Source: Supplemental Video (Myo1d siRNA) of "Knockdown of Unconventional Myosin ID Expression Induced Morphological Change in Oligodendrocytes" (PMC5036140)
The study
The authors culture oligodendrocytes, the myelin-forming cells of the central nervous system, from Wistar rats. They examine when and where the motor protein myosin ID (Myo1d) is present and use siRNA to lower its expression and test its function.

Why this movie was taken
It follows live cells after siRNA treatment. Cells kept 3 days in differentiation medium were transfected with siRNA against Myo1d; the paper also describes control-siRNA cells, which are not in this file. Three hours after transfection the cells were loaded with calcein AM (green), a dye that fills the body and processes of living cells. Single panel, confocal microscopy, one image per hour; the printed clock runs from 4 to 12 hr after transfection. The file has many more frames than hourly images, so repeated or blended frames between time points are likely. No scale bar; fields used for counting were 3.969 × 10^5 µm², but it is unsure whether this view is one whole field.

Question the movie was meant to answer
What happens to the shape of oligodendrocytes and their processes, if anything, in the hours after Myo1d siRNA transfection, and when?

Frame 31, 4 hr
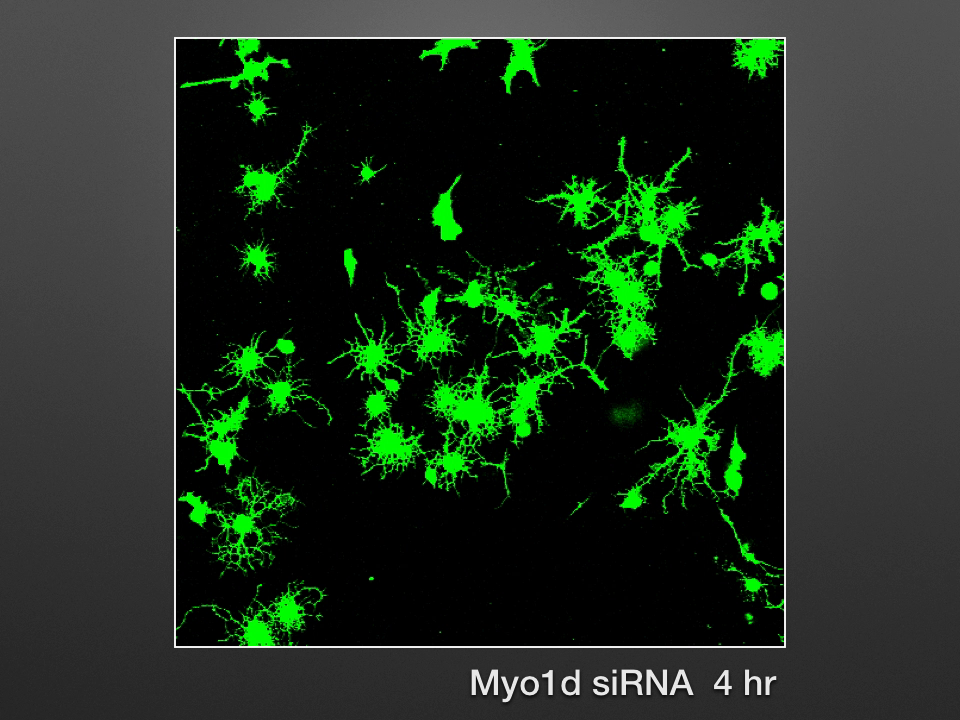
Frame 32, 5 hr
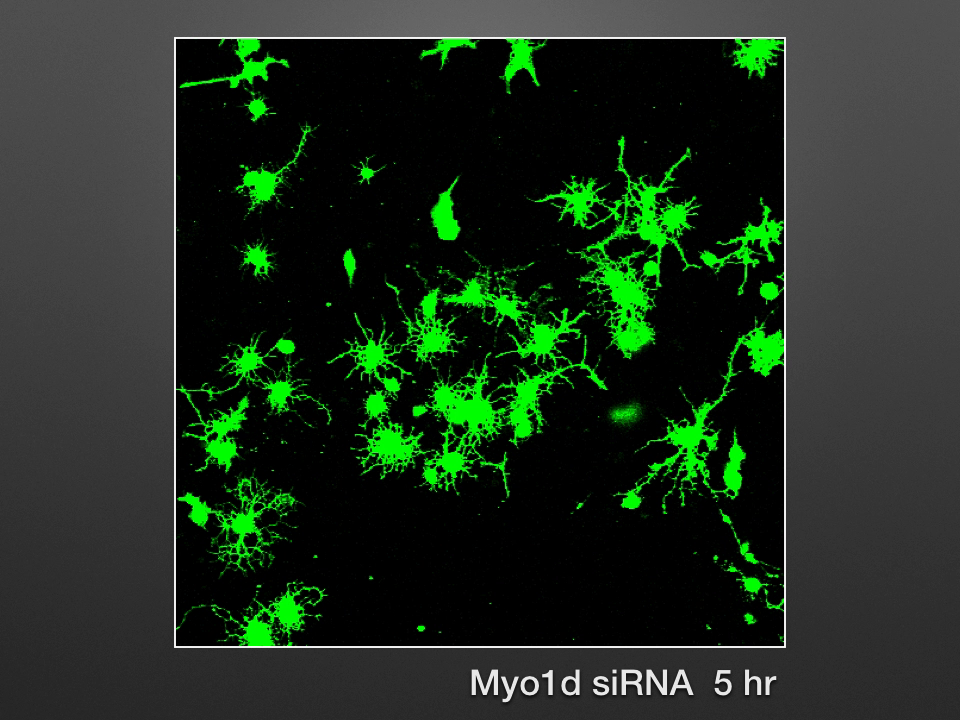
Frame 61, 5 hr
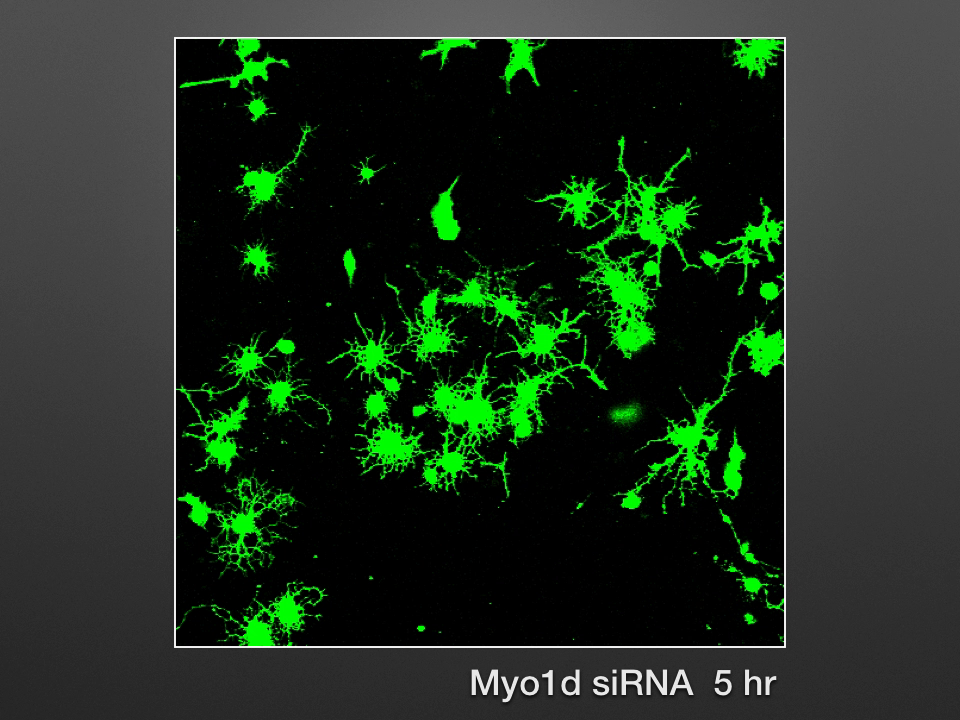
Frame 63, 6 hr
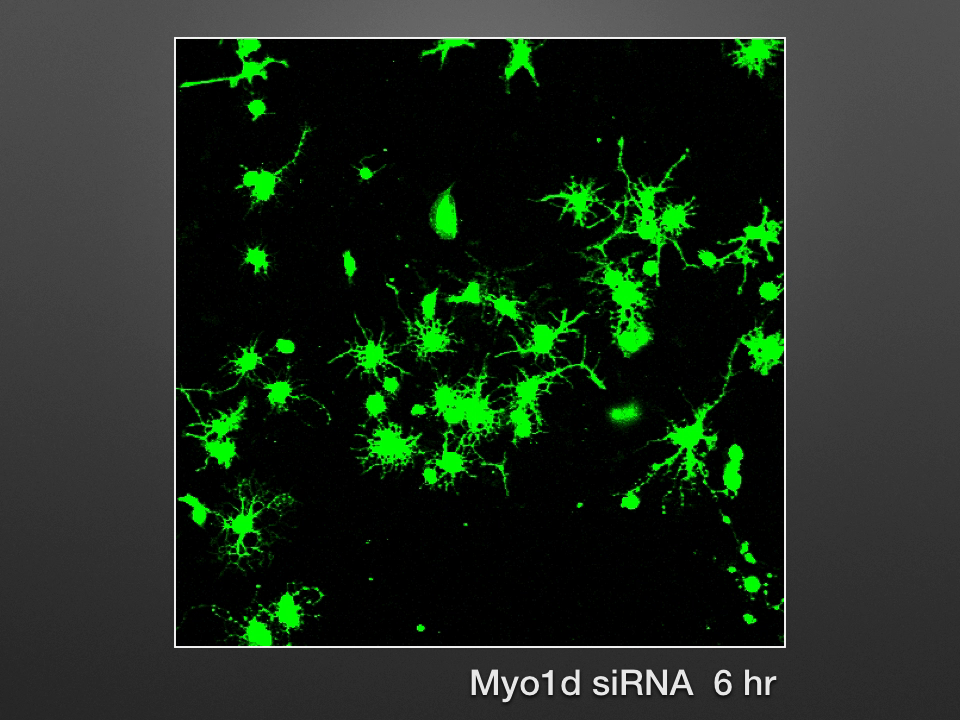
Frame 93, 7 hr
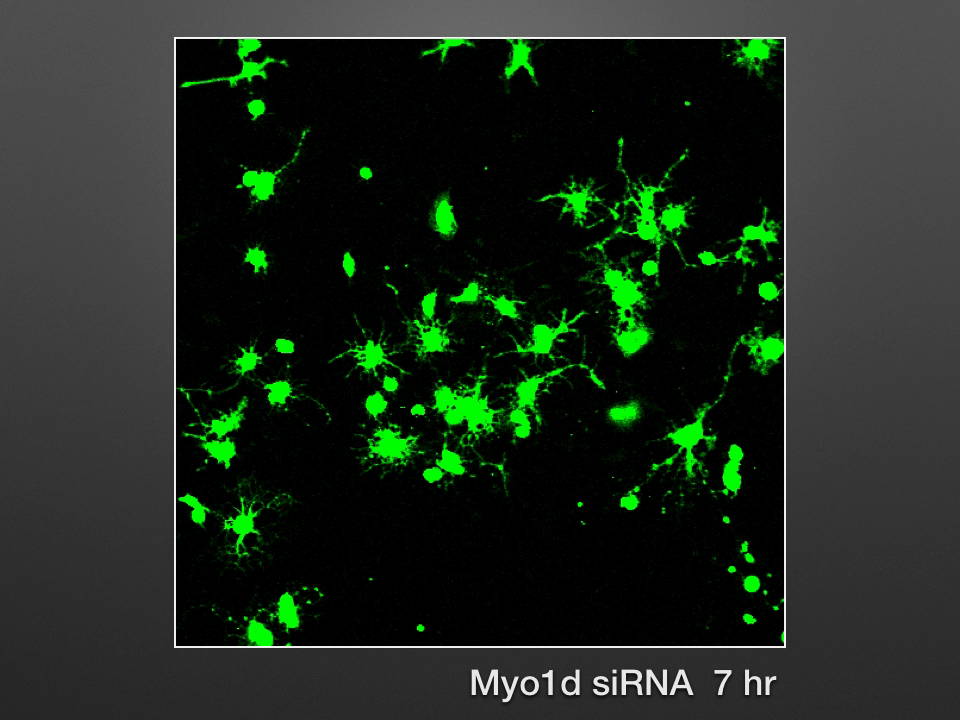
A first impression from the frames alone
Processes break into rows of beads along their old paths, resembling membrane pearling rather than retraction. Frames: between 5 and 7 hr several distal branches become lines of discrete bright dots lying where the branch ran, with little shortening toward the soma. Established knowledge: a membrane tube pearls when membrane tension outweighs cytoskeletal support, and class I myosins help hold membrane to actin and influence tension. Inference: a pearling instability after weakened membrane-actin coupling would explain beads, fixed paths and loss from the thinnest branches first. This is a more testable mechanism than general lost support. Osmotic swelling or calcium-driven cytoskeletal breakdown would also bead processes.

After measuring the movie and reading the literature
Oligodendrocyte branches bead in treated and control cells
In one movie after Myo1d siRNA, some thin oligodendrocyte branches (4 of 9 traced) broke into stationary dots without shortening by 7 hr, and similar beading appeared later and less widely in the one control movie, so it gives no evidence for a Myo1d-specific membrane-tension effect.

What causes the beading cannot be settled from these files: they hold one calcein channel, one field per condition and one still per hour, without a membrane label, death marker or Myo1d measurement. What follows separates what is seen from what is inferred.

Seen: in the Myo1d-siRNA movie some thin oligodendrocyte branches turn into rows of dots on their old course between 5 and 7 hours. Of nine hand-traced paths, four became patchy or dotted by 7 hours with signal still at the original tip. The paper's word 'retraction' does not describe those four well. The other five behaved differently: one beaded but lost its distal half, two were still continuous at 7 hours, and the two from the lacy disc cell, a named example, faded from the tip inward. One of the four also lost its tip after 7 hours.

Against a wider claim: a field-wide bead count did not rise, only about half of detected beads persisted an hour later, and loss depended weakly on distance from the cell body. Signal at beads fell, with a median of 0.61 of its 5-hour value and 1 of 24 above 1, so dye gathering into beads is not shown. Clipped brightness limits this measure.

The control-siRNA movie beads too. By eye, one whole cell passes from branched at 8 hours to a rounded body with dots at 10 hours, some fine fibres become dotted, and a slender cell develops fixed swellings. But none of five traced control paths broke apart, and control beads more often kept or gained signal (11 of 25 above 1.1), so the two fields may not show one identical process. Thin-process length surviving at 12 hours was 78% in control and 11% after Myo1d siRNA; the authors' ten-field counts also show a difference (Fig. 6b).

Inferred: the simplest account is injury-type degeneration of thin processes, more extensive in the Myo1d-siRNA field, about 65% likely. A pearling instability caused by lost Myo1d is not supported, though not excluded. The paper measured Myo1d mRNA only at 48 hours, at about half. In neurons latrunculin neither altered nanopearling nor induced varicosities, and fibroblasts lacking NM1 resisted swelling better; these are other cells and only weak evidence.

Beading of degenerating axons is known. What remains is modest: some branches in these movies break up in place, and the control is not free of it. A membrane label with fast imaging, unimaged wells and an early Myo1d blot are the missing tests.

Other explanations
1. Myo1d loss weakens membrane-actin coupling and causes pearling (first reader). About 10%. FOR: fixed paths in 4 of 9 traces; rounded beads; Myo1d lies with actin in distal thin processes; far more loss than in control; beads not at pre-existing bright spots. AGAINST: beading also in control; 23 of 24 beads do not gain signal; irregular spacing (CV 0.52, n=17). Tube radius v spacing cannot be tested at 1-2 px width. Literature in other cells does not favour it: NM1 loss raised membrane elasticity and resistance to hypotonic stress in fibroblasts; latrunculin did not alter nanopearling or induce varicosities in neurons. Paper shows about half the mRNA left, at 48 hr only.
2. Dye fading and clipping make uneven tubes look dotted. About 15% as the whole account, probably contributes. FOR: clipping, dimming, bead signal falls. AGAINST: rounded swellings are visible; beads not at 4 hr peaks (n=13, p=0.80).
3. True retraction. About 10%. FOR: disc-cell paths and LLproc lose distal signal first; twig B does so after 7 hr. AGAINST: 6 of 9 traced paths keep tip signal to 7 hr.
4. Phototoxic, transfection, osmotic or calcium injury: possible triggers within the best explanation, not separable here.

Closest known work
Nearest, opened: PMC5036140 (source): same movies; reports process retraction/degeneration and the treated-control difference. Left over: in-place beading in 4 of 9 traced paths, and beading in the control.
PMC11706780 (opened, passages): neuronal axon nanopearling set by membrane mechanics; says degenerating axons bead, presumably from tension and cytoskeleton loss. Same kind of shape change; differs in cell and scale. This makes the beading itself a known kind.
PMC3676349 (opened, passages): time-lapse of cultured rat oligodendrocytes losing processes after NMDA; called retraction; no beading in passages returned.
PMC7886671 (opened, passages): review of axonal varicosities from mechanical stress, calcium and microtubule loss; neurons.
PMC4969604 (opened, passages): NM1, a Myo1c isoform, and membrane tension in fibroblasts; no beading.
PMC4490561 (not opened; search abstract): beads-on-a-string protrusions in apoptotic monocytes.
Ten title/abstract searches found no paper on Myo1d and pearling; that is a limited search.

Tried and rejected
Field-wide bead counts were uninformative or negative: they start high in both movies (119 Myo1d, 128 control) because tips and short segments also pass, and they do not rise above the start; control goes 79 at 7 hr to 98 at 12 hr. Component counts share the weakness. Bead sites against matched random sites: in the Myo1d movie, 4 hr local mass changes direction between 6 and 7 hr and branch-point distance is further at 6 hr but not different at 7 hr; tip distance equal at 6 hr and larger at 7 hr. No claim made. Beads at 4 hr peaks: p=0.80 (n=13) Myo1d, p=0.009 (n=17) control; small hand-chosen sample. CV is not a clean bead measure in control: two paths already had CV 0.41 and 0.46 at 4 hr. Spacing against tube radius not attempted (tubes 1-2 px). Two scripts failed and were rerun in corrected form.

